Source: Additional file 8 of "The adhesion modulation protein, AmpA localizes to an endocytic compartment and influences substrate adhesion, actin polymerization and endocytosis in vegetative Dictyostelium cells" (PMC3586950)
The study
The authors ask what the protein AmpA does in growing (vegetative) Dictyostelium discoideum amoebae, comparing wild-type cells with ampA knockout and AmpA-overexpressing cells in several migration settings.

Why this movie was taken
It is the wild-type reference for the under-agar assay; matching movies show the knockout and the overexpresser. Cells were placed in a well cut in a thin layer of 0.8% agar on a glass cover slip, with 0.5 mM folic acid (a chemoattractant) in a separate trough. Cells that leave the well lie between the agar and the glass. Imaging began 3 to 5 h after cells were added, from underneath, with a 40x objective on a confocal microscope. Single greyscale panel, apparently transmitted light, with no fluorescent marker mentioned. One frame every 10 s for 5 min (31 frames), played at 2 frames per second. Scale bar 20 µm. The direction of the folic acid source is not marked in the frames.

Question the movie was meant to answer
How do wild-type cells move, and what shapes do they take, when under agar on glass with a folic acid source nearby?

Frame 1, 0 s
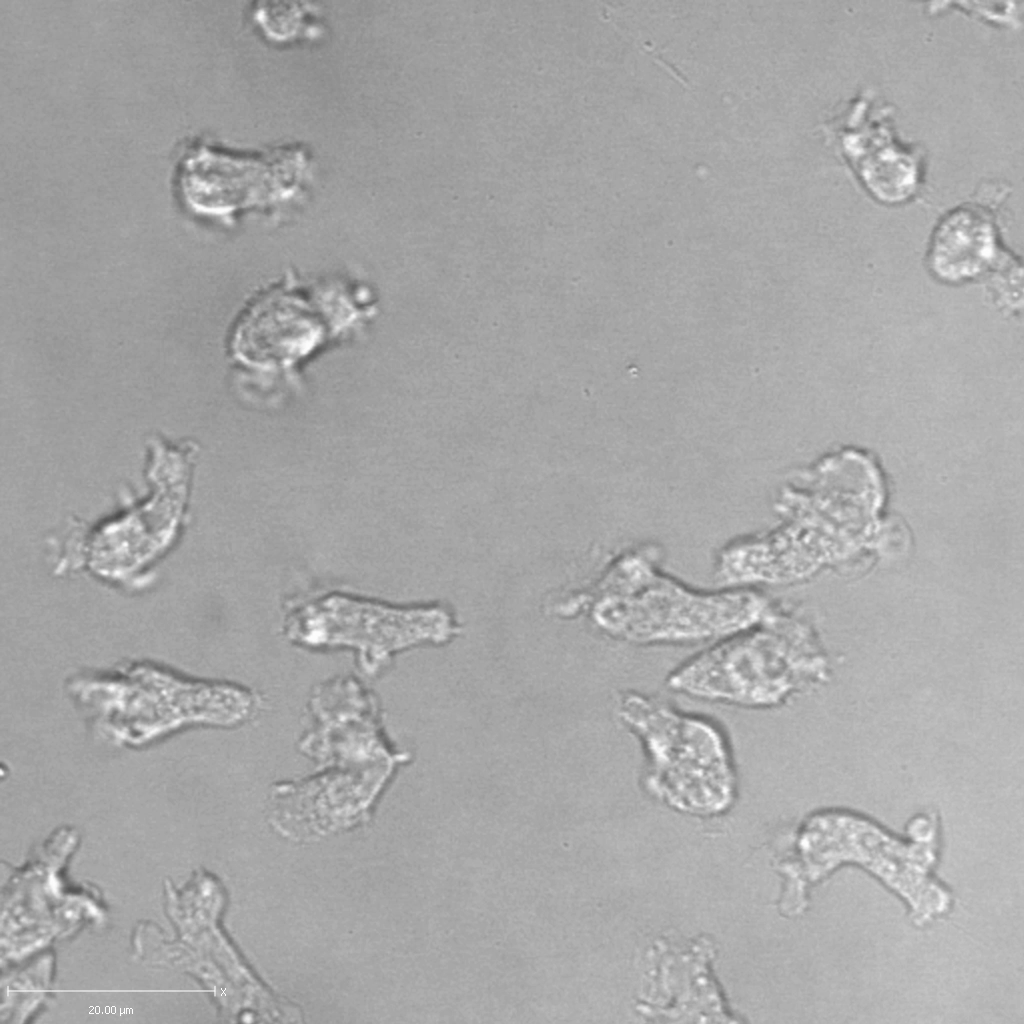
These are growing Dictyostelium amoebae, cells that hunt bacteria partly by sensing the folic acid they release. In other work, folate binds a G-protein-coupled receptor, and signalling downstream of it biases Arp2/3-driven actin assembly toward the source while myosin II contracts the rear and flanks. Under agar, a cell must also wedge itself between gel and glass, which flattens it and favours pressure-driven blebs alongside actin-filled pseudopods. Moving forward then depends on balancing protrusion, grip on the glass and release of the rear. AmpA, a secreted protein linked to adhesion and migration, may tune that balance, and these wild-type cells set the baseline.

The cells are already polarised or actively reshaping. Many are elongated, about 15 µm long, with granular, organelle-filled bodies; one of the clustered cells tapers to a point opposite a broad, ruffled end, probably its rear and front. Others are bent or carry several projections, as if pseudopods compete. Clear, rounded bulges on a few cells could be blebs or thin pseudopods, and only their growth rate would tell. More compact cells are perhaps less flattened. The long axes share no obvious direction, so this single frame shows neither chemotaxis nor speed.

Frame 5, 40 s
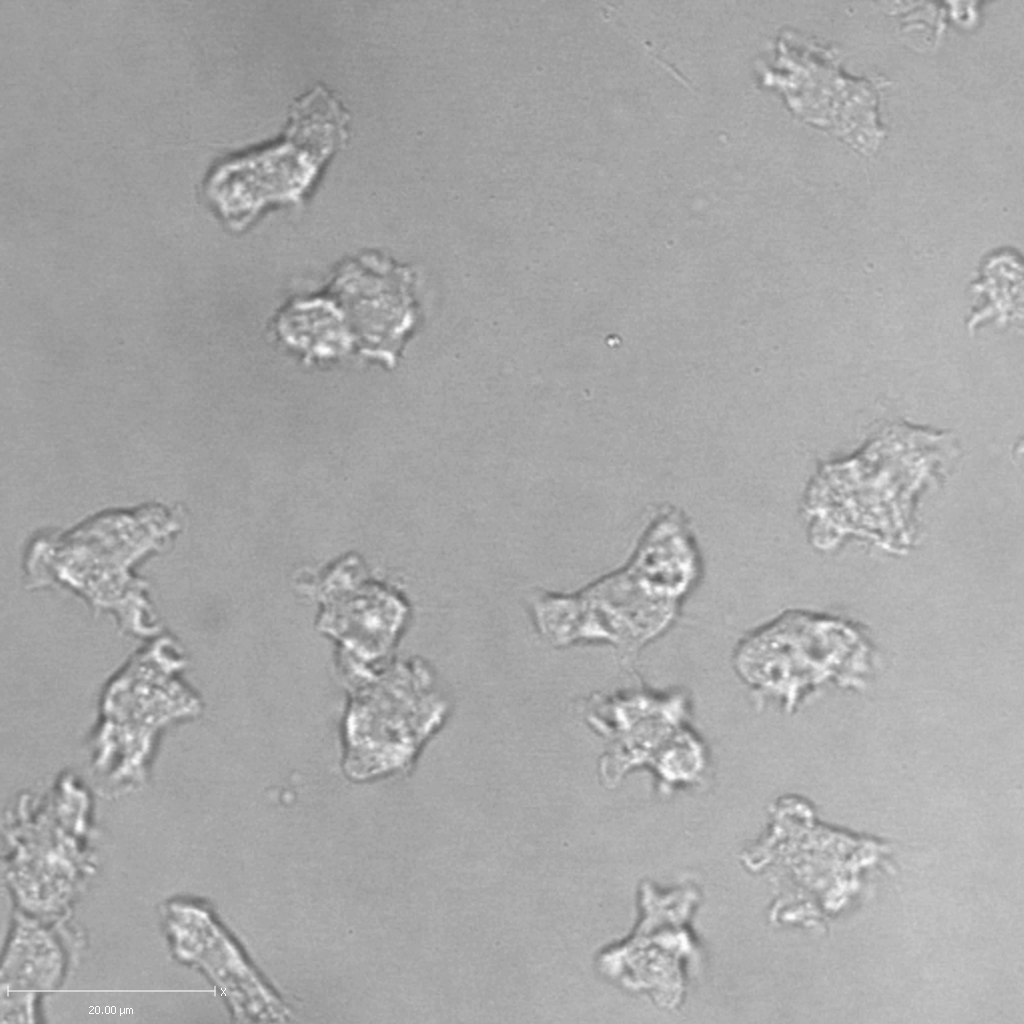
The cells are moving by repeatedly remaking their fronts, so a long axis at one instant is a poor guide to where a cell will go. In the central cluster, one cell grows a pseudopod from its flank by 10 s, withdraws its former far end over the next 20 s, then shifts granular cytoplasm into the new arm, turning sharply. Probably a new actin patch outcompetes the old end, while myosin II contraction retracts it and helps drive cytoplasm forward. The bent cell likewise loses its arched shape and now bears several short projections.

Its tapered neighbour keeps its polarity longer, advancing about 5 µm with the ruffled end leading and the point rounding up, which supports the earlier front-rear reading. A compact cell near the top flattens as it travels about 8 µm, suggesting closer contact with the glass. Several clear bulges have vanished, but 10 s sampling cannot separate blebs from pseudopods. Directions still differ, so chemotaxis remains unproven.

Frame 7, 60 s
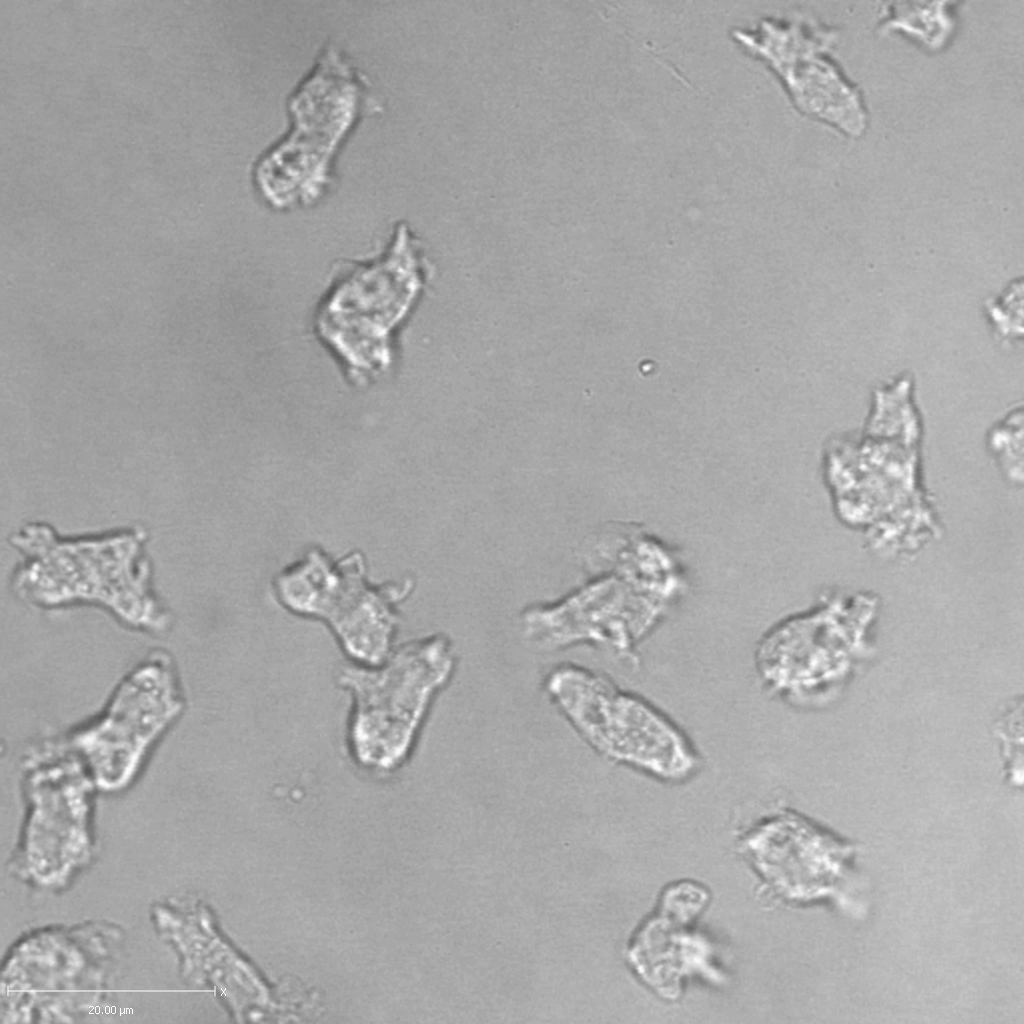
The cells are resolving competing projections into one dominant front, and the switch can take seconds. A compact cell bristling with short projections in the central cluster sends out a narrow, clear arm by 50 s, reaching about 5 µm beyond its former edge. By 60 s the arm stops lengthening but widens and fills with granules, leaving a smooth, elongated cell. Its opposite end barely moves, so this is repolarisation before much travel. Probably one actin-rich front suppresses its rivals while cortical tension pushes cytoplasm into it; a bleb could have started the arm.

An already elongated cell near the top advances at both ends, its rear by about 5 µm, so protrusion and rear release are coupled there. Two lower cells develop blurred projections outside the focal plane, perhaps probing upward against the agar. Several fronts now extend toward roughly the same side, a hint of shared bias, but the folate direction remains unknown.

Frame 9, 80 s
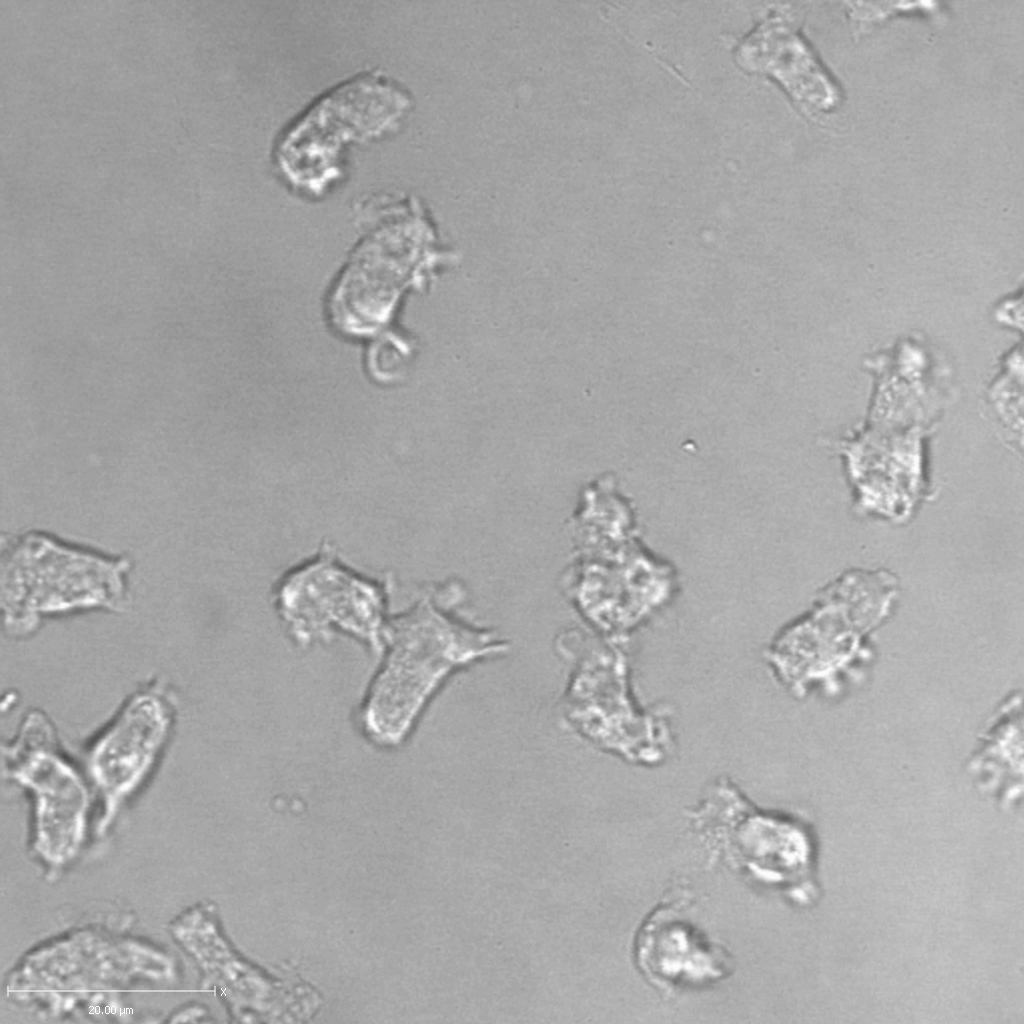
The cells are alternating between thin, exploratory fronts and granular lobes that carry the body forward. A compact cell right of centre spreads an irregular, clear sheet by 70 s, then by 80 s fills it with granules into a broad lobe. Its rear barely follows, bearing small knobs that could be blebs or remnants of adhesive contact. Probably Arp2/3-driven actin opens the front, and rear contraction helps move cytoplasm into it.

Front dominance proves brief. The smooth, elongated cell from 60 s bends and roughens again, while its neighbour withdraws a side arm by about 4 µm in 10 s and extends a new one at a sharp angle.

One lower cell spreads a spiky, thin front opposite its blurred projection, so that projection may be a rear lifting off the glass, not the upward probe I suggested. Several cells advance toward one side while marks on the background stay fixed, strengthening the hint of bias, but one cell at the edge heads elsewhere.

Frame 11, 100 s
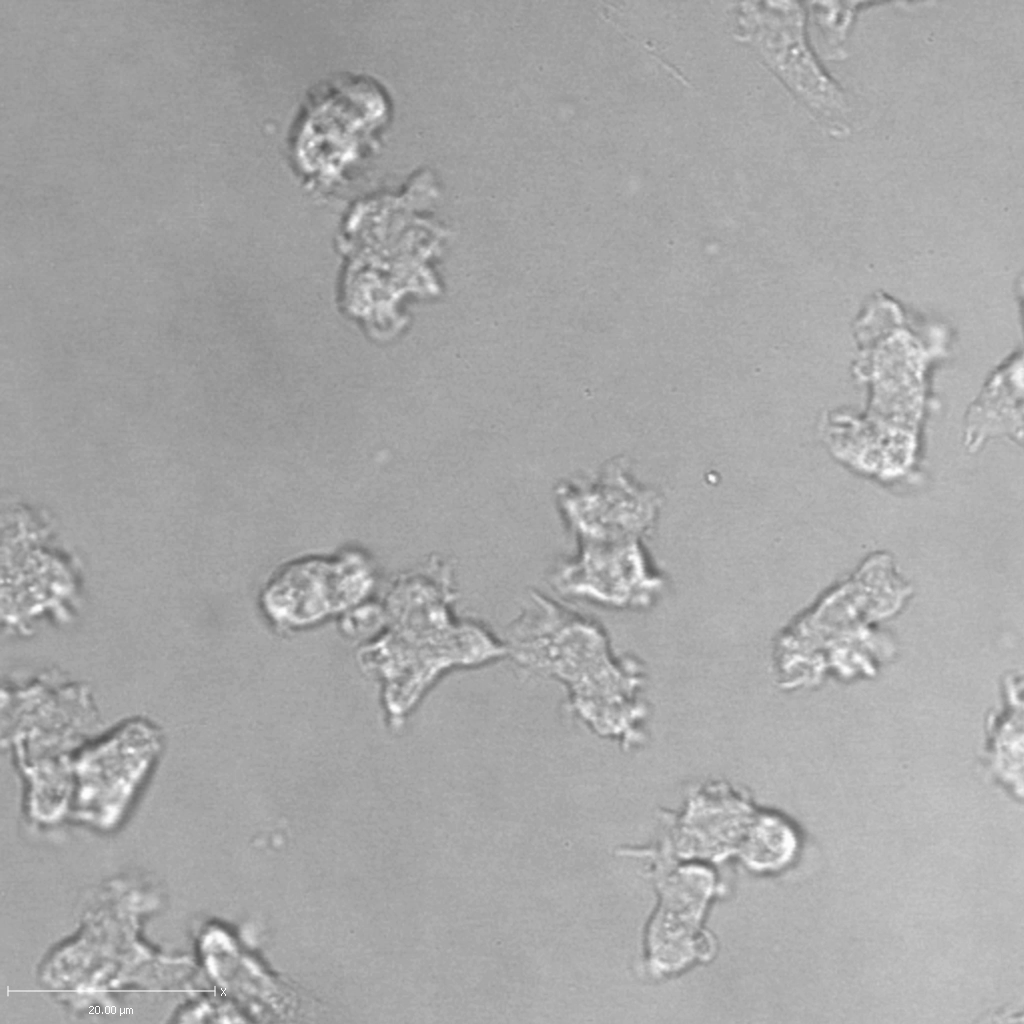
The cells differ mainly in how quickly the rear follows the front, so progress depends on release as well as protrusion. In the long cell toward the right, the front advances about 4.5 µm and the rear about 4 µm in 20 s, roughly 12 µm/min, with a clear cap ahead of the granules. The many-armed cell in the central cluster instead fills its side arm and a second lobe while its rear thins to a point; probably myosin II empties the rear while adhesion holds its tip. Near the top edge, another cell thins as its trailing tip is drawn out about 2 µm instead of being released; its leading end lies partly out of view.

Flattening is reversible: a compact lower cell elongates within 10 s, whereas the bean-shaped cell shortens and rounds, perhaps loosening from the glass. A clear spherical bulge at one rear shrinks within 10 s, fitting a bleb. The lower cell with the spiky front fills it with granules while its bright, rounded rear trails, supporting the lifted-rear reading. Most new fronts keep the shared bias.

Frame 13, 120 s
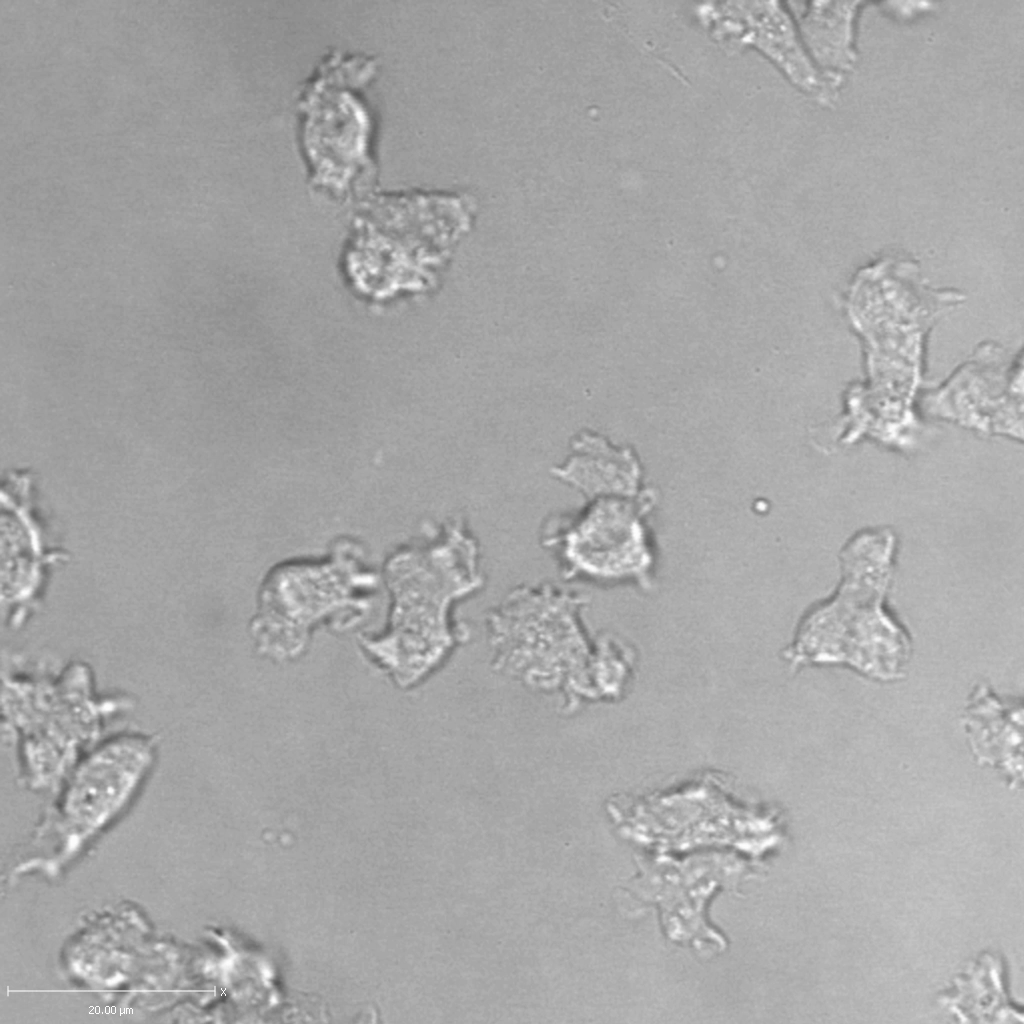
The cells are turning scattered projections into broad fronts, while rears catch up at different times. In the central cluster, the many-armed cell lets go of its neighbour, draws in its side arm and rear, and advances about 3.5 µm with the remaining lobe, so the side arm it was filling at 100 s lost the competition. Another cell farther ahead in the cluster spreads a thin, jagged sheet in front of a compact body. That ragged edge fits actin-driven protrusion better than a smooth bleb.

The long cell toward the right again moves both ends, by about 3 µm. Its lower neighbour extends a narrow front only about 2.5 µm; its knobbly rear becomes smooth and broad but stays put, probably still gripping the glass.

Not every protrusion follows the shared bias. The oval cell behind the many-armed one grows a lobe the opposite way. The tapered cell at lower left, near the edge, puts out a thin, forked process, also away from the bias. Its opposite end has drawn back about 2 µm in this interval and about 7 µm since 60 s, so the process probably grows from the end now leading, and is not a retraction fibre left behind a cell moving with the others.

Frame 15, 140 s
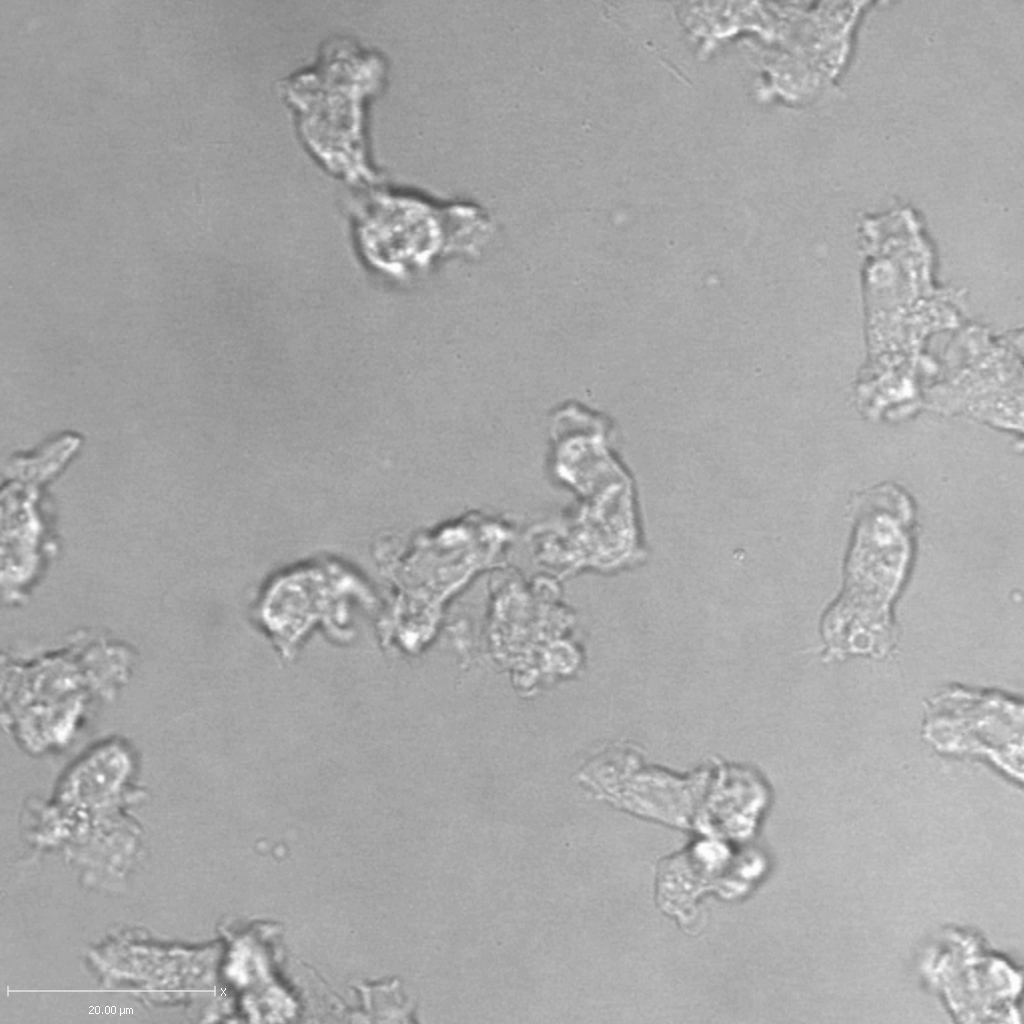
The cells are turning thin fronts into cell-body movement as gripping rears give way. In the lower neighbour of the long cell, the front gains about 4 µm while its broad rear narrows by roughly a third and moves only about 1.5 µm, leaving fine threads, probably retraction fibres. This supports the adhesion reading: contraction seems to empty the rear before it fully detaches. A round vesicle there may be the contractile vacuole, which expels water.

In the central cluster, the jagged sheet seen at 120 s fills with granules and advances about 3 µm, so it became a working front. The oval cell at the cluster's trailing edge draws its opposing lobe in to a short spike. The granular, rounded cell on the cluster's other side bears smooth, rounded bulges, possibly blebs. At the left edge, a cell loses its short side prongs and extends a narrow front along the shared bias.

The bias is not absolute. The tapered cell at lower left draws in its forked process by 130 s, then spreads a thin, ragged sheet from that same end, so it replaces one front with another while still facing away from the shared bias.

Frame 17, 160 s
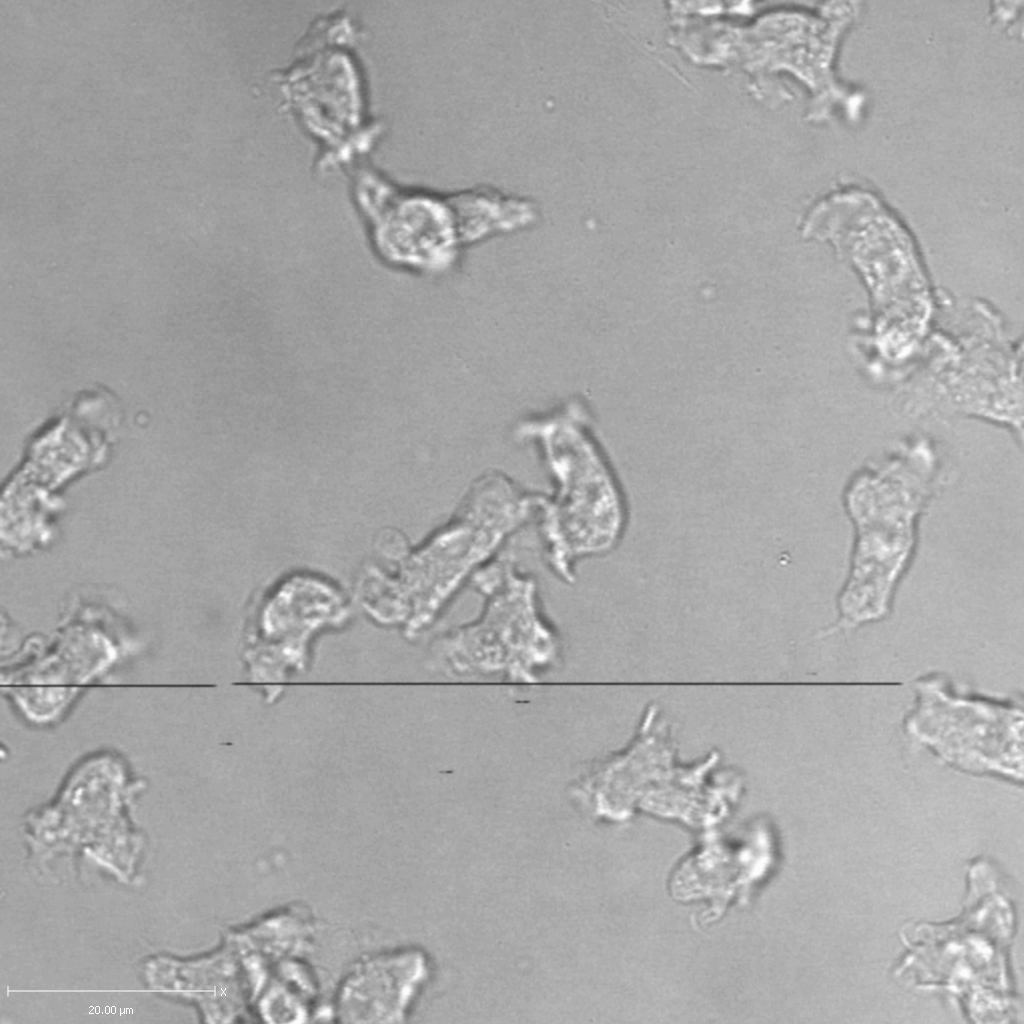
The cells are now letting go at the back, so lagging bodies catch up with their fronts. The lower neighbour of the long cell advances about 4.5 µm in front and 3.5 µm behind; its rear narrows to a single trailing thread. Together with its earlier delay, this supports contraction working against grip until contacts yield. In the central cluster, the cell that made the jagged sheet draws in its side lobe, leaving a spiky tail while its front barely advances, so it is mainly consolidating.

Protrusions also change type. The granular cell beside it loses its rounded bulges, pushes out a lobe by 150 s and becomes angular and spiky. The elongated cell between that cell and the oval one, formerly many-armed, gains a smooth, clear, nearly spherical bulge within 10 s, a good bleb candidate, while its leading end advances. The oval cell widens its short spike into a lobe, again facing away from the shared bias.

The left-edge cell moves its body into its new front. The lower-left cell fills its ragged sheet, which gains no ground, and its opposite end gives up only about 1 µm, so its advance against the bias has slowed. The rounded cell near the top extends an arm about 4 µm across the shared bias.

